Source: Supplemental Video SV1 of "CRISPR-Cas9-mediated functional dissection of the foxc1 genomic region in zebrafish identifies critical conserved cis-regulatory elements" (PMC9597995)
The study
The authors use CRISPR-Cas9 to delete non-coding DNA around foxc1a and foxc1b, the two zebrafish relatives of human FOXC1, a transcription factor gene linked to eye disorders. They then examine development and gene expression in the deletion lines.

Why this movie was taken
It is part of the basic description of one line, foxc1a ΔCED1-3, which lacks about 152 kb downstream of foxc1a, including three conserved elements (CED1, CED2 and CED3). Live embryos at 78 hours post-fertilization are filmed to look at blood flow. Two panels are stacked: wild type above (labelled WT), homozygous mutant below (labelled CED1-3). The images are greyscale with no fluorescent marker described. More than one body region is shown: the first frame shows the tail, the last the head and trunk. A red arrow is overlaid on the lower panel in the first frame. Frame interval and scale are not stated, and no clock is printed.

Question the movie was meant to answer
How does blood flow in homozygous deletion embryos compare with wild type in the body regions shown?

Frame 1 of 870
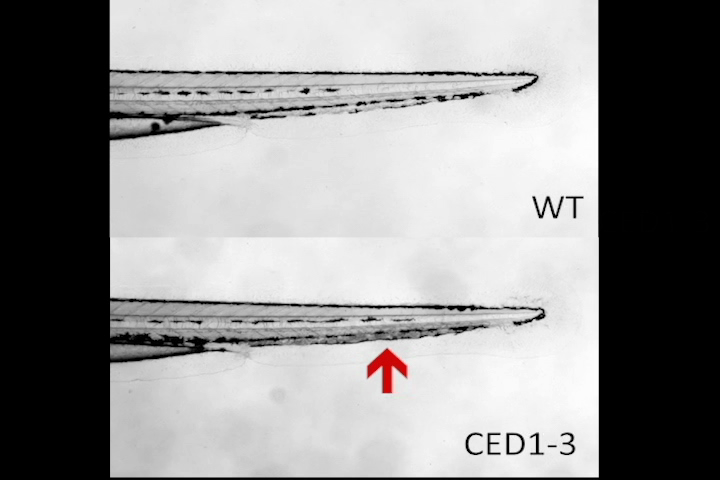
The tail circulation is a closed loop driven by the heart: the dorsal aorta carries blood tailward beneath the notochord, then blood turns near the tail tip and returns through the caudal vein. At this age the vein is surrounded by the caudal haematopoietic tissue, where blood stem and progenitor cells lodge, and intersegmental vessels run up between the muscle blocks. Unlabelled red cells can be followed because haemoglobin absorbs light and the cells scatter it.

Foxc1a is known from other work to act in somite, heart and vessel development. The deletion removes possible long-range enhancers, so the movie tests whether losing that DNA compromises circulation.

Both embryos have built a straight, tapering tail with a notochord, chevron-shaped muscle segments, a fin fold and melanophore stripes, so the mutant's basic body plan has formed here. Its ventral tail differs: above the arrow, the tissue between and around the ventral melanophores is darker and grainier than the pale wild-type strip. Red cells are probably crowded in the caudal vein region, as expected if blood pools there. Expanded haematopoietic tissue, extra pigment or a difference in focus could look similar. A single frame cannot show whether blood is moving in either fish.

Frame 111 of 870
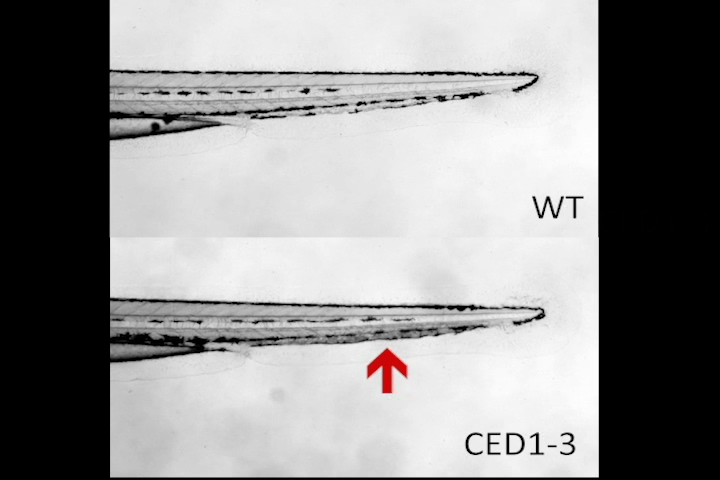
Blood is circulating through both tails, and the mutant's is slow and crowded rather than stopped. In the mutant's dorsal aorta, dark red-cell clusters advance toward the tail tip in small steps. In the caudal vein region above the arrow, the grain creeps back toward the trunk. The band's overall extent and darkness stay constant because cells leaving it are replaced by others, so its steadiness is a balance of inflow and outflow. This shows that much of the dark material is moving blood, although enlarged haematopoietic tissue could still add to it.

The wild-type aorta and vein also carry cells, tailward and headward respectively. They are sparser and travel several times faster: near the tail end, wild-type aortic blood covers about two muscle segments per heartbeat, the mutant's about half a segment. Fast, dilute cells leave the wild-type strip pale.

Aortic flow surges about every 12 frames in both fish, as expected from heartbeats, so the mutant heart must be beating and ejecting some blood. Neither tail bends or twitches, so muscle contraction is not pushing the blood; the fish are probably anaesthetised.

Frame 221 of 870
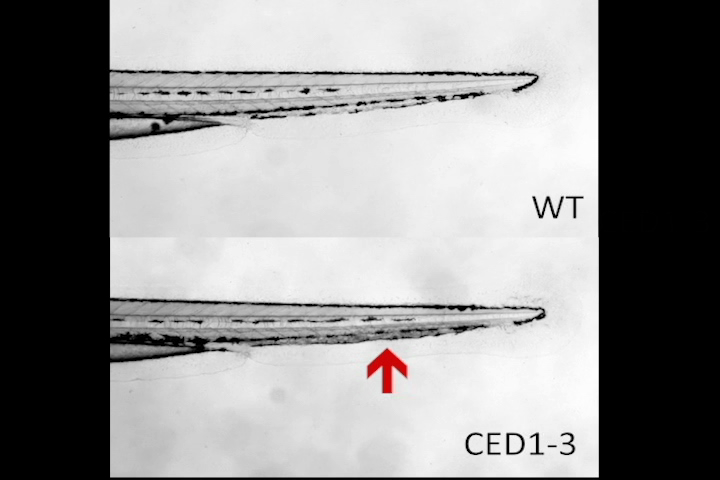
The mutant's caudal vein region is draining slowly toward the trunk while new red cells enter it, so its darkness is steady although its cells are not. Flow there is slowest above the arrow and toward the tail tip, where the grain moves no more than about a quarter of a muscle segment per heartbeat, and quickens toward the vent as channels merge. Slow, densely filled channels on the low-pressure venous side would look like this.

The band's position beneath the axial muscle, from just behind the vent to short of the tail tip, matches the caudal vein plexus and its haematopoietic tissue. The wild-type vein empties along the same route with sparser, much faster cells.

The intersegmental vessels are used too. Both fish show faint, intermittent flicker along them. Late in this interval one dark cell or clump in the mutant climbs from the aorta between two muscle blocks, so at least some of these vessels are open. Extra pigment cannot explain moving grain, though the mutant's melanophores above the yolk extension do look denser.

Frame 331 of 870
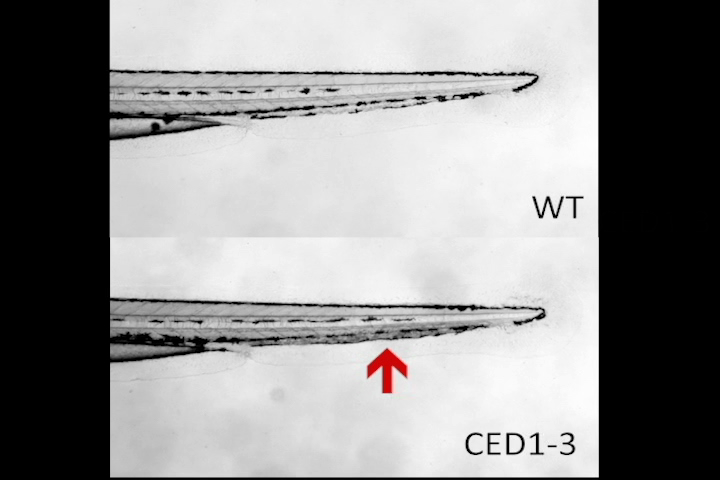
The mutant's tail circulation continues at the same slow pace. Its aorta still carries crowded cells tailward in pulses, about half a muscle segment per heartbeat near the tail end, and its vein still returns them more slowly toward the trunk. The wild-type vessels keep carrying sparser cells several times faster. Persistence over a third of the movie makes a passing slowdown unlikely.

The pulses recur about every 12 frames in both fish, so the mutant's slow flow is not explained by a markedly slow heartbeat. Less blood ejected per beat, greater resistance in its vessels or unusually crowded blood could each produce it.

The mutant's surrounding tissue looks healthy: its muscle segments and notochord remain translucent and sharply bounded, without the opacity that dying tissue usually shows. That does not argue against impaired circulation, because zebrafish embryos are known to survive several days without any circulation [PMC7554775]. Whether a weak heart or a vessel defect lies behind the slowing cannot be judged from the tail alone.

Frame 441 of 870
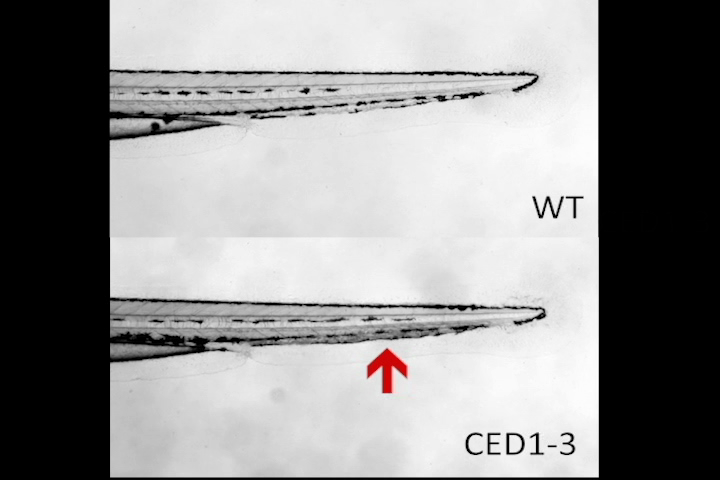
Both circulations are unchanged up to the middle of the movie: red cells still run tailward in the aorta and headward in the vein of each fish, fast and sparse in the wild type, slow and densely packed in the mutant. The mutant band neither clears nor darkens appreciably because venous outflow roughly matches arterial delivery.

Near the arrow and toward the tail tip, the zone of moving cells below the aorta is deeper in the mutant than in the wild type, and its lower edge bows slightly outward. A thin-walled vein and plexus widened and filled by red cells would look like this. Widened channels would also help explain the slow drift, because the same volume of blood moves more slowly through a larger cross-section. Enlarged haematopoietic tissue could still contribute to the depth, and a slight difference in how the fish lie could too.

Because the band is already filled and stays nearly steady, the crowding probably developed before filming began. The cells within it are still being exchanged.

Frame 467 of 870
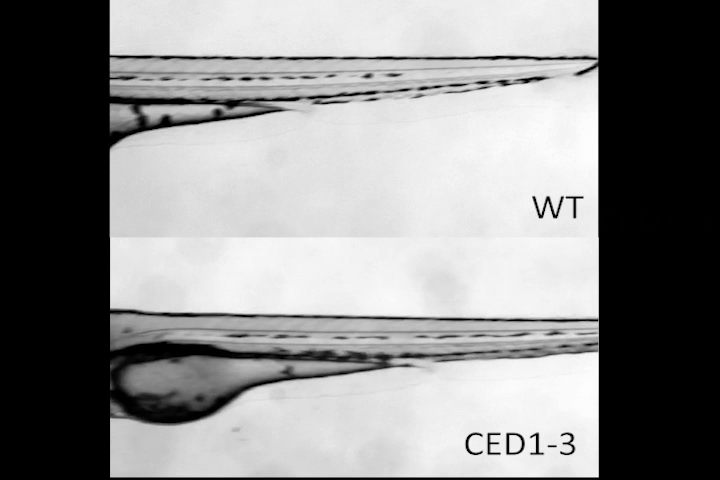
Neither embryo is swimming. Both bodies pass through the field without bending, so the dish is being moved to bring the trunk into view, the mutant first. The shift says nothing about flow, and motion blur hides any red cells.

The mutant's trunk now shows a rounded yolk with its extension, under straight axial muscle and notochord. Yolk is still a normal food reserve at this age, and too little of the wild-type yolk is visible to compare. Above the yolk extension, the mutant's melanophores still form a thicker, more clumped band than the thin wild-type line, which supports the earlier impression of denser pigment there. The posterior cardinal vein, which carries tail blood toward the heart, runs through this region, so pigment could mask blood within it.

The mutant's heart should lie just ahead of the yolk. The pulsing tail aorta already implies that it beats; its size, filling and emptying would help show whether weak pumping slows the tail's blood.

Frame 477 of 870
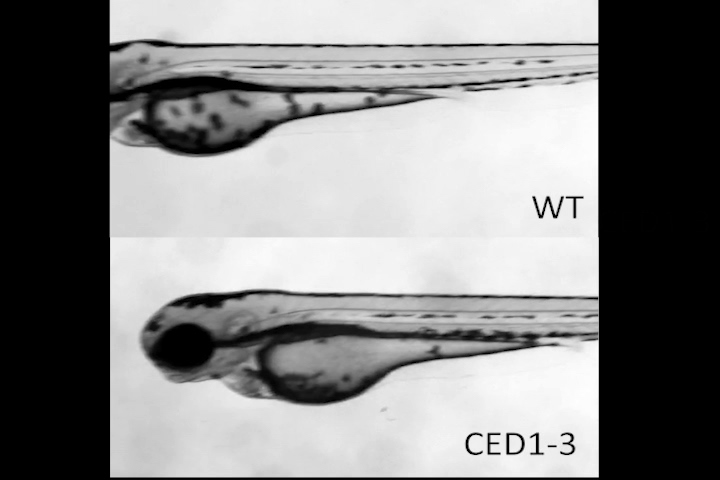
Both embryos are still being carried through the field without bending, and the mutant's head and heart region have now come into view. The mutant has formed a round, heavily pigmented eye, an ear vesicle with internal structure, and a heart lying between the jaw and yolk, so losing this DNA has not prevented these organs from forming.

The mutant's pericardial sac bulges only modestly, and the partly visible wild-type sac looks broadly similar. In other work, embryos lacking foxc1a itself lost blood flow from 72 hours and most had a swollen sac [PMC7912076]. This mutant, still perfusing its tail at 78 hours, looks milder, as expected if the deletion lowers foxc1a activity only in part. Weak pumping or high vessel resistance could still slow its tail blood. The sac holds grainy grey tissue, probably heart wall with some blood, but movement of the whole fish hides any beat.

Wild-type melanophores are scattered across the yolk's side, whereas the mutant's gather mostly along its lower surface. With the mutant's clumped band above the yolk extension, this suggests differently distributed pigment cells, although individual variation could explain it.

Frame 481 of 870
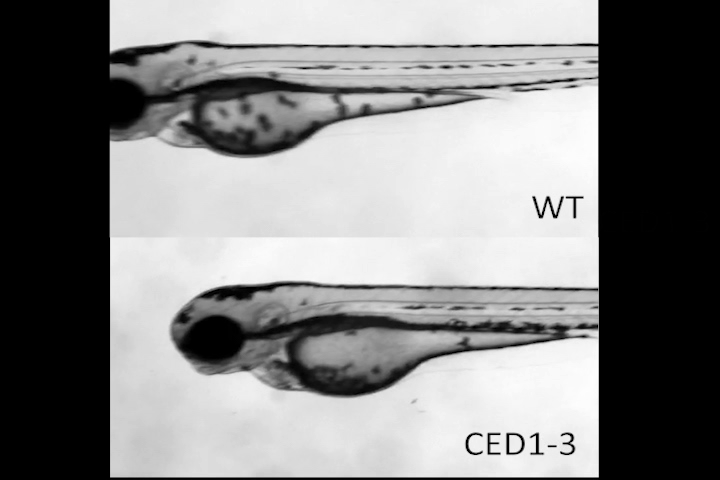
Neither fish is swimming: both straight bodies are still being repositioned, which brings the wild-type eye, ear region and whole pericardial sac into view for comparison. The two sacs have similar modest outlines, so the mutant still shows no gross oedema, but their contents differ. The wild-type sac has a clear, pale space around a compact darker patch against the yolk, whereas grainy grey tissue fills more of the mutant's. That material could be a heart holding blood, a differently shaped or positioned heart, or simply another phase of the beat. This interval covers only about a third of a heartbeat during repositioning, so it cannot be used to judge beating in either fish.

The two yolks are now comparable and similar in size, so the mutant shows no obvious lag in consuming its yolk. This makes general developmental delay a weaker explanation for its slow, crowded tail circulation.

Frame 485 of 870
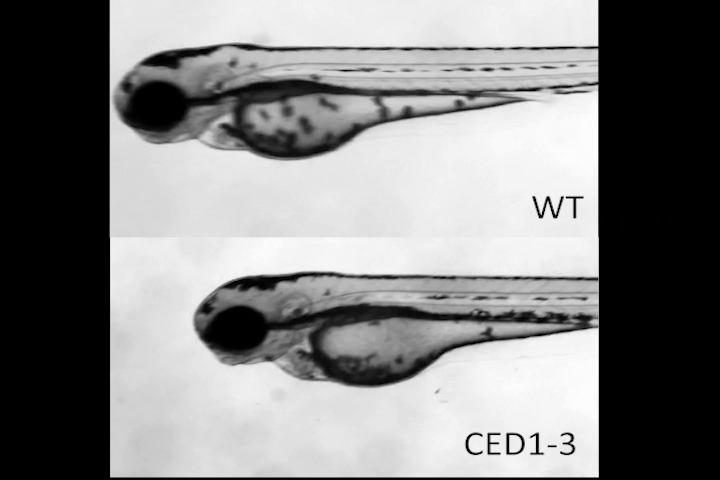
Both embryos are still being repositioned without bending, and the whole wild-type head can now be compared with the mutant's. The two heads and pigmented eyes are broadly similar in size and shape, and both have a blunt lower jaw. FOXC1 is linked to eye disorders in people, and embryos lacking foxc1a develop small eyes in other work [PMC7912076], but this mutant has no gross eye reduction. Fine defects in the front of the eye would be hidden by this dense pigment and low magnification.

The wild-type heart region looks greyer and fuller within its pale sac than at the previous note. A chamber filling with blood during the beat could do this, but blur from the moving fish could too. The mutant keeps grainy grey tissue through much of its sac. Four frames span only about a third of a beat, so its fuller look could still be one phase of the cycle, or a differently shaped heart.

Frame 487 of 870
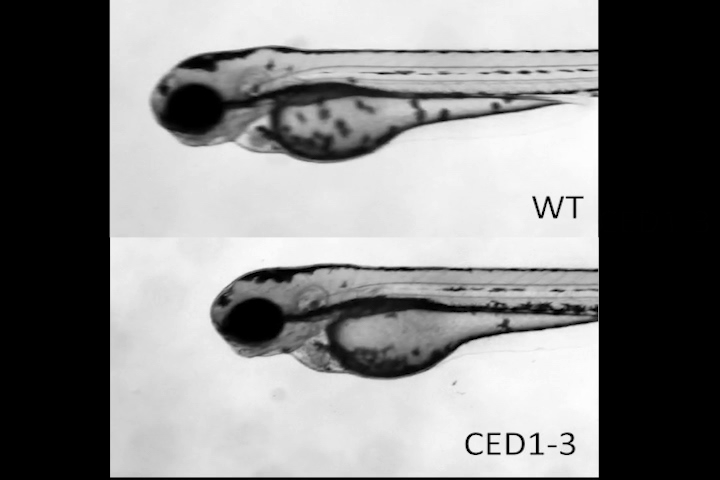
Both hearts change slightly in the short time covered here, as beating chambers would, while the fish are shifted without bending. The wild-type heart's grey tissue stays gathered against the front of the yolk but looks smoother and slightly more compact, with clear pericardial fluid ahead of and below it. The mutant's grainy grey mass becomes more rounded, with a little clear space behind it next to the yolk. Two frames are only about a sixth of a heartbeat, and blur could explain differences this small.

Clear fluid therefore surrounds part of the mutant's heart, and the sac is no more swollen than before. The rounded mass is probably a chamber loaded with red cells, although a differently placed heart would also alter its outline.

In both fish, the dark streak at the front of the yolk keeps its shape and is as dark as nearby melanophores, so it is probably pigment rather than blood.

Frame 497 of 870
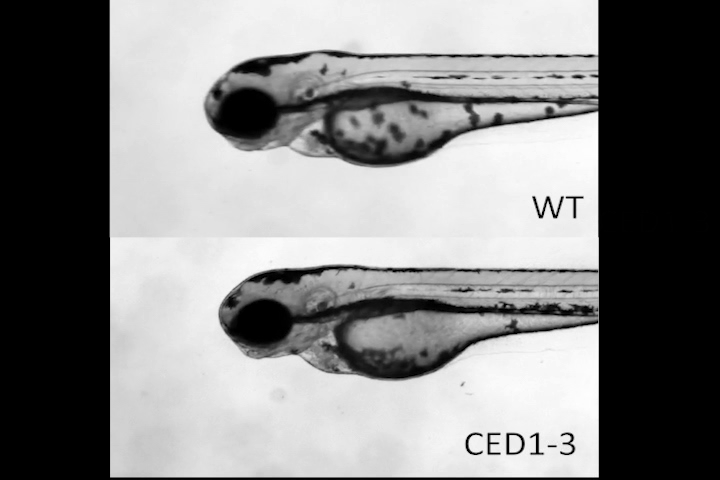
Both hearts are probably passing through most of one beat. At the previous note the mutant's sac held a rounded, evenly grainy grey mass. That mass is now paler and more broken up toward the jaw, with darker tissue gathered lower down against the yolk. The nearby eye, ear and yolk melanophores keep their shapes, so a contracting or refilling chamber explains this better than the fish's small shift, although slight rolling or blur could contribute. The wild-type heart's grey patch varies more subtly inside its clearer sac.

A beating mutant heart agrees with the pulses seen earlier in its tail aorta: the heart contracts and ejects enough blood to reach the tail, though that blood moves slowly there. Too little ejected per beat, or too much resistance downstream, remain the main candidate causes. Neither sac swells, and neither body bends as repositioning continues.

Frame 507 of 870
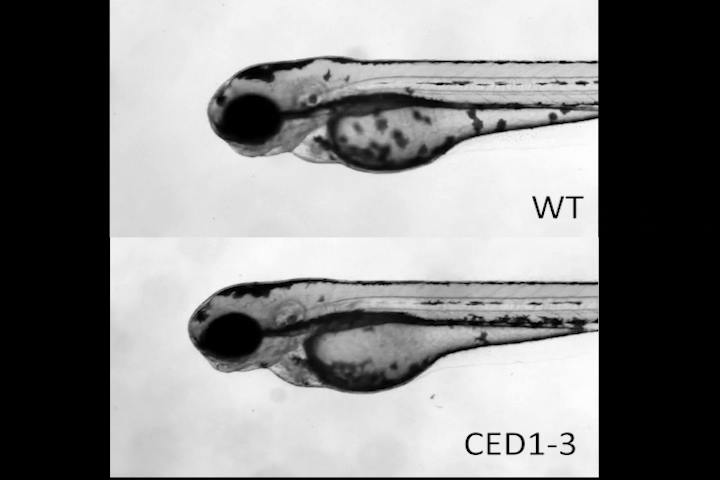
The wild-type heart is very probably beating. A rounded grey patch appears in front of the pigment streak beside the yolk early in this interval, then shrinks and pales without disappearing, while nearby melanophores keep their shapes. A chamber that fills with blood, then contracts and partly empties, would do this.

The mutant's grainy grey tissue also changes, looking rounder and more central midway, then darker and lower against the yolk. The fish is being shifted, so slight rolling or blur could contribute, but a beat is the more likely cause because its tail aorta pulsed earlier. Unlike the wild type's, the mutant's sac stays mostly filled. Its heart may empty less completely, hold more blood or simply sit differently. Incomplete emptying would deliver less blood per beat and could help explain the slow tail flow, but the outline here is too indistinct to measure it. Neither sac swells.

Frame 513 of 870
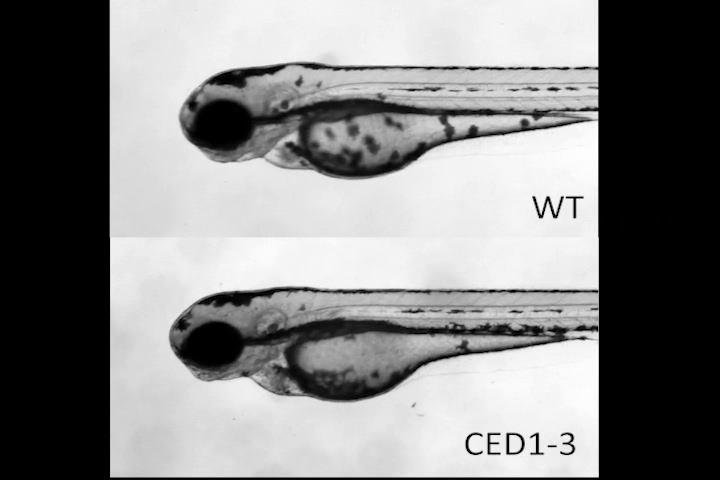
The wild-type heart keeps blood or heart tissue in the same place while its shade and outline vary slightly, which fits a beating chamber that never empties completely. A grey patch stays beside the pigment streak at the front of the yolk, looking a little rounder or paler from moment to moment, with clear pericardial fluid toward the jaw. The interval spans about half a heartbeat, so a full cycle would not be expected.

The mutant's sac still holds more spread-out, grainy material, darkest against the yolk. Its small shifts in shade would fit half a beat but are no larger than repositioning could cause, so this interval adds little on the mutant heart. Neither sac swells: the slow tail circulation is still not accompanied by gross oedema.

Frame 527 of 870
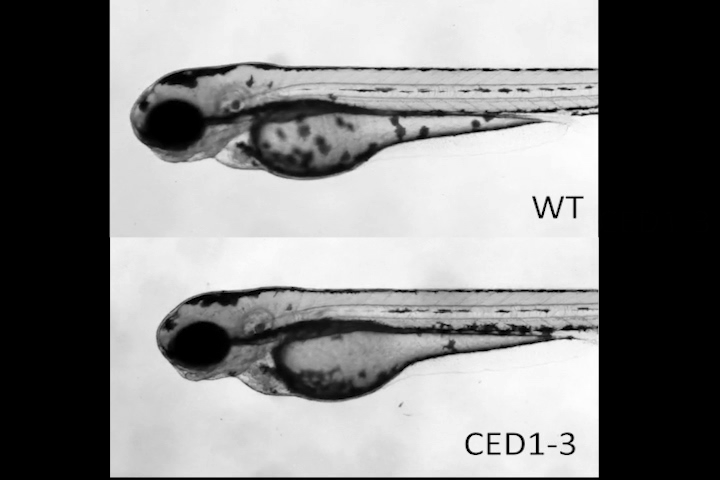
Both hearts go through about one beat. In the wild type, a rounded grey patch, probably a blood-filled chamber, stands in front of the pigment streak beside the yolk late in this interval, then becomes paler and smaller while the eye and yolk melanophores stay sharp. Partial emptying during contraction explains this better than blur.

In the mutant, the grainy tissue draws together into a rounder mass, with a paler gap between it and the yolk, and then spreads back toward the yolk. The change is subtler than in the wild type and some repositioning continues, but it resembles a chamber filling and contracting.

Both yolk extensions are now visible back to about the vent. The mutant's melanophores stay clumped above much of the extension, where the wild type has a thin line. This strengthens the case for a pigment-pattern difference, separate from the moving blood that darkens the caudal vein region farther back.

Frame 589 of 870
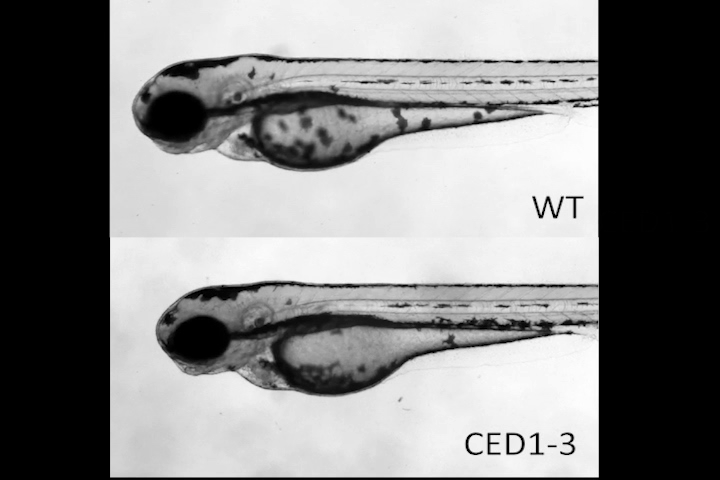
Both hearts are beating, and this is the cleanest evidence so far because both fish come to rest early in the interval. With the eye, ear and yolk melanophores holding their places, the wild-type heart's grey patch swings between rounder, darker and paler states about every 11 to 12 frames. The mutant's grey mass alternates between mottled and smoother, fuller states about every 12 to 13 frames, so its rate is close to normal. Slow tail flow is therefore unlikely to come from a slow heart rate; a smaller volume per beat or greater vessel resistance fits better.

Blood is also moving in both trunks. The dorsal aorta beneath the notochord and the posterior cardinal vein below it flicker more than the neighbouring muscle in each fish, although heavy pigment hides parts of the mutant's vein. The cells pass too quickly here to compare speeds. Neither sac swells.

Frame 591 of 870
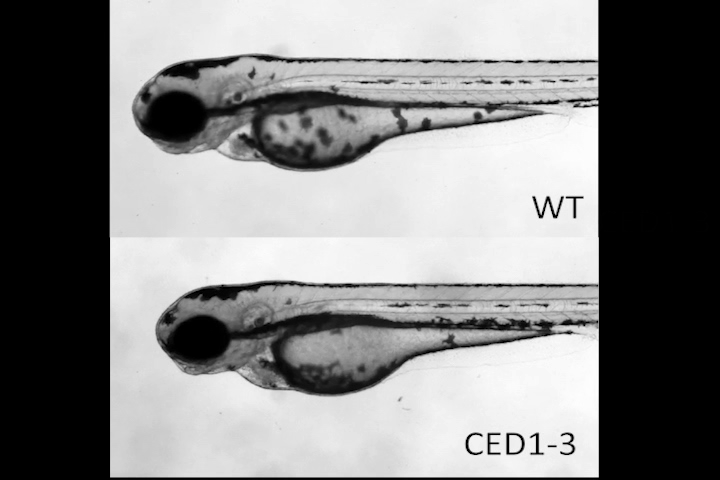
The mutant's heart is in the fast part of a beat. Over just two frames, with the eye, ear and yolk melanophores essentially fixed, the pale gap between its rounded grey mass and the yolk largely fills with darker tissue. A chamber filling with blood next to the yolk, where venous blood enters the heart, would do this. A contracting heart swinging its wall into that space is the main alternative. Blur or rolling of the fish is a poor explanation.

The wild-type heart changes over the same two frames: its grey patch becomes rounder and more distinct in front of the pigment streak, as a refilling chamber would.

The mutant heart therefore changes shape as briskly as the wild type's at this moment. With blood already seen moving in its tail and trunk vessels, the fault is one of how much or how easily blood flows, not of whether it circulates.

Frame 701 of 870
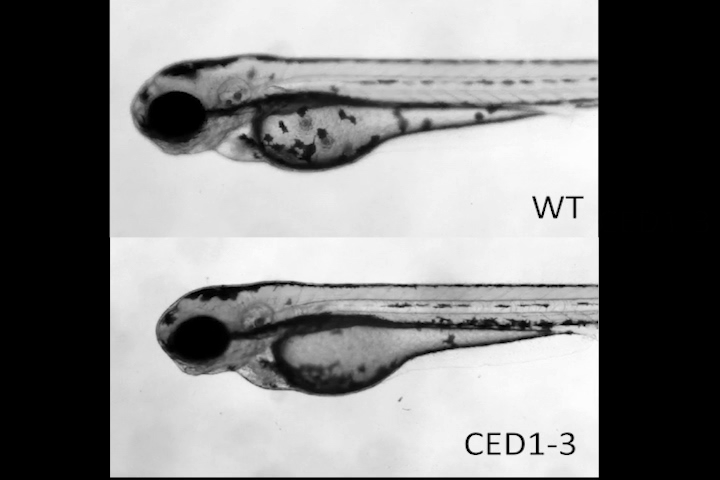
Both hearts beat steadily throughout this interval, the wild type's about every 11 to 12 frames and the mutant's about every 12 to 13. Fine stripes repeatedly cross each heart while the body stays in place, as interlaced video would produce where only the heart moves fast between scan lines. The mutant's beat swings its tissue almost as strongly as the wild type's, so no gross weakness of contraction is visible, though ejected volume cannot be measured here.

Blood flows in both trunks in the expected directions: tailward in the dorsal aorta and headward in the posterior cardinal vein. No difference in trunk speed can be established.

Late in the interval the plane of focus in the wild type moves: yolk melanophores nearest it look crisper while the trunk blurs, though the pigment cells themselves have not contracted or moved. Some sharpen as others soften into rings, so they lie at different depths, probably on both flanks. The mutant's mid-flank shows no such patches, even blurred, which supports a real pigment-pattern difference.

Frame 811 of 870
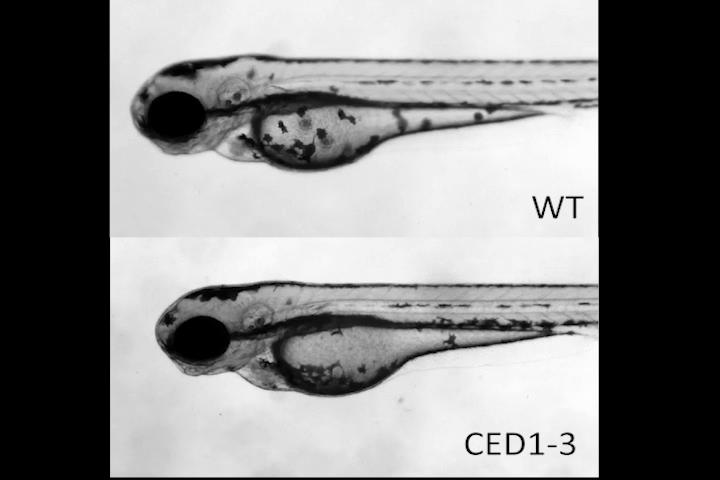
Both hearts keep beating regularly, about every 12 frames in each fish. The wild-type grey patch ahead of the yolk shrinks and pales, then becomes rounder and darker again, while neighbouring melanophores hold still. The mutant's plane of focus drifts during the first half. Once it settles, its sac holds a smoother grey mass that still changes shape with every beat, below a dark streak that now resolves into branched melanophores. Focus and overlying pigment therefore account for much of the earlier graininess.

Blood still runs in the mutant's trunk, tailward in its aorta and headward in its posterior cardinal vein between the pigment clumps. The wild-type trunk lies out of focus, which weakens its signal, but its aorta still shows tailward movement.

The sharper view also shows the mutant's yolk melanophores joined in a lace-like network low on the yolk. Its mid-flank still has only tiny spots, so the pigment-pattern difference holds. Neither sac swells.

